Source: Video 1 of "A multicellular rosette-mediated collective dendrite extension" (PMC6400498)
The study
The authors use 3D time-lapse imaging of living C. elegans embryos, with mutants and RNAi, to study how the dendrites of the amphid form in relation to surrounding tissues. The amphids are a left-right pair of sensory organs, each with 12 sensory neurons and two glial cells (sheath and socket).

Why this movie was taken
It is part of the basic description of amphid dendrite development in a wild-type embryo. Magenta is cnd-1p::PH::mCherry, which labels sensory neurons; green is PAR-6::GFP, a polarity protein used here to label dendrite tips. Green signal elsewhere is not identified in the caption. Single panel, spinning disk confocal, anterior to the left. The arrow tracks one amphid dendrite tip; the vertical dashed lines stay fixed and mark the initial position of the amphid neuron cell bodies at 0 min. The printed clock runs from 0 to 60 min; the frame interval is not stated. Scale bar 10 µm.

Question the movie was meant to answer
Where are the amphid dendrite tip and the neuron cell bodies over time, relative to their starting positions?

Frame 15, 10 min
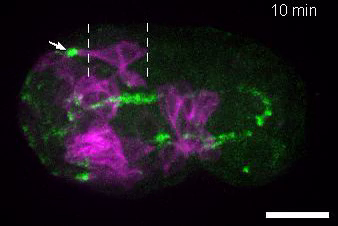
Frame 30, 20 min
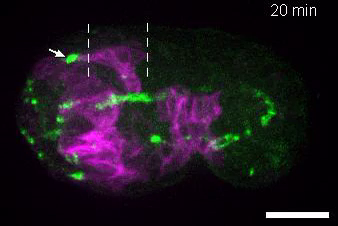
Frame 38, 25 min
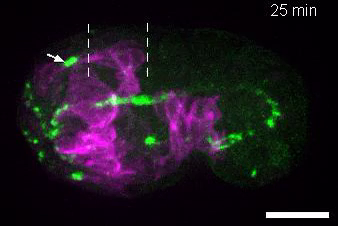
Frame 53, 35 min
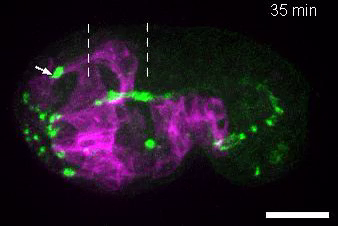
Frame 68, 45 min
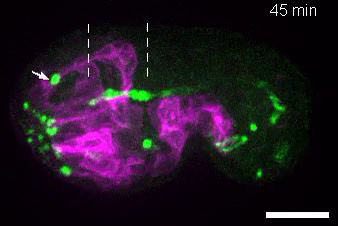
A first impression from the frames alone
The amphid tip stretches during its stall, then rounds up later. Seen: the tip's PAR-6 spot is compact at 0 to 5 min, becomes about 2 µm long by 15 to 20 min while net advance is nearly zero, stays elongated to about 40 min, and is rounder from 45 min. Its long axis tilts forward and toward the midline, roughly the path the tip takes after 25 min. Inference: the shared apical domain may be loaded by tension before the tip moves, so the stall could be resistance rather than absence of force. Alternatively the individual tips rearrange into a row, or the spot is viewed from a different angle.

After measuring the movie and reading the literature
Growing dendrite tip lengthens, then rounds up
In one worm embryo, the bright spot marking the joined tips of a bundle of growing sensory dendrites looks longer for about 20 minutes and then rounder, but this is not tied to a real pause, and a changing viewing angle could explain part of it.

Untested first: there are no other movies, no depth data and no force measurement, so the cause of the shape change cannot be shown here. Everything below is one tip in one embryo.

The movie follows one amphid bundle of a wild-type embryo being drawn toward the nose, with PAR-6 marking the shared tip. The first reader saw the spot lengthen while the tip paused and later round up, and suggested tension before movement.

The lengthening is real in projection. Only 13 separate images exist. The spot is about 1.5 µm long, ratio 1.35, at 0-5 min; 2.2-2.4 µm, ratio 1.9-2.2, in all five images from 15 to 35 min; and 1.7-2.0 µm, ratio 1.2-1.5, from 45 min. Thresholds change this little with a better arrow mask. The start and the late rounding are less secure: a second measure gives 1.8 at 0 and 40 min and 1.7 at 55 min. A mid-body spot stays nearly round from 15 min. The other amphid tip passes ratio 2 once in 13 images.

The pause is weak. From 10 to 25 min the tip gains little anteriorly but moves 1.5 µm toward the midline, near the lateral edge where projection shortens such motion. The paper's five displacement traces share no plateau then. The spot stays long through the fast steps at 25-35 min and is rounding in a slow step at 40-45 min; shape and speed are uncorrelated over 12 steps. So 'stretched while stalled, released on moving' is not supported. Tension in general is not excluded.

My preferred reading, inferred, is that the patch grows as PAR-6 gathers, lies obliquely at the bundle end and turns with it, then looks rounder through compaction and a changed view. Tilt predicts about the transverse widening seen, but the anterior-posterior shortening of about a quarter goes against roll alone and needs nose curvature or real reshaping.

The source paper pictures both states in Figure 3E, apparently from this embryo, and an elongated DYF-7 spot in Figure 4B, without discussing or plotting shape. In its one pictured stalled dyf-7 embryo the spot is two-lobed at 30 min and a shorter oval at 60 min. Figure 3-supplement 1 was not opened. The nearest paper opened, PMC7900421, reports pores that stop when adjacent epidermis is ablated and that stretch or split after rpn-6.1 RNAi. What is left as new is a mild wild-type lengthening in one projected tip.

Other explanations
1. Towing tension stretches the patch, about 25%. UNTESTED: no force or recoil measure.
FOR: tips sit at the hyp5 edge; PAR-6-marked pores are reported as stretched or split after rpn-6.1 RNAi.
AGAINST loading during a stall: the rise in AR follows the 1.5 µm step at 5-10 min, persists in both fast steps at 25-35 min, and does not track speed over 12 steps. In the 1 stalled dyf-7 embryo pictured, the spot is two-lobed and long at 30 min and a shorter oval at 60 min without advance (by eye, two time points), so rounding need not follow arrival. The axis is usually 16-34 degrees off the dendrite, not along it.

2. Tips or pore parts rearrange from a row to a cluster, about 20%. UNTESTED: single tips are not resolved and the spot is saturated (7-30 pixels).
FOR: two lobes in the dyf-7 spot.

3. Viewing angle alone, or measurement artefact, about 10%.
FOR: no depth data; 0, 40 and 55 min depend on the measure.
AGAINST: elongation at 15-35 min holds in every measure used, and the anterior-posterior shortening is not explained by roll.

Direction prediction (axis 27-31 degrees at 15-25 min, motion 39-43 degrees at 25-35 min) is 1 event, and motion during 15-25 min itself was at 72-107 degrees, away from the axis.

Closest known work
Nearest opened: PMC7900421. Same: PAR-6:GFP amphid pores towed with the epidermal front; ablating adjacent epidermis stops the pore (n=4); after rpn-6.1 RNAi pores are 'stretched anteriorly' and may split. Differs: stretching is in a perturbed state. In the passages read, no wild-type elongation-then-rounding, aspect ratio or recoil was found; its videos and the rest of the text were not checked. Left as new: a lengthened, then rounder, wild-type patch in 1 tip.

PMC6400498 (source, opened): same towing, tip shape over time not described.

PMC8221789 and PMC3153439: abstract openings only, not opened; they concern dendrite extension and later compartment shape.

Low et al. 2019, cited by the source for tip junctions, was not found and not read.

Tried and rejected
- 96 frames as independent samples: only 13 distinct images.
- AR following speed: no correlation, n=12 steps.
- White-pixel arrow mask: clipped the pale spot at 50-60 min; replaced by an arrow-component mask, which is unstable at 0 min at low thresholds.
- Green-minus-red measure: noisier, and disagrees at 0, 40 and 55 min; reported above, not discarded.
- Tail spot as control: too dim.
- Registration on the mid-body green band: failed at some steps.
- Dendrite direction at 0-5 min: hit the search limit.
- Figure 3E wild type as a replicate: apparently the same embryo.

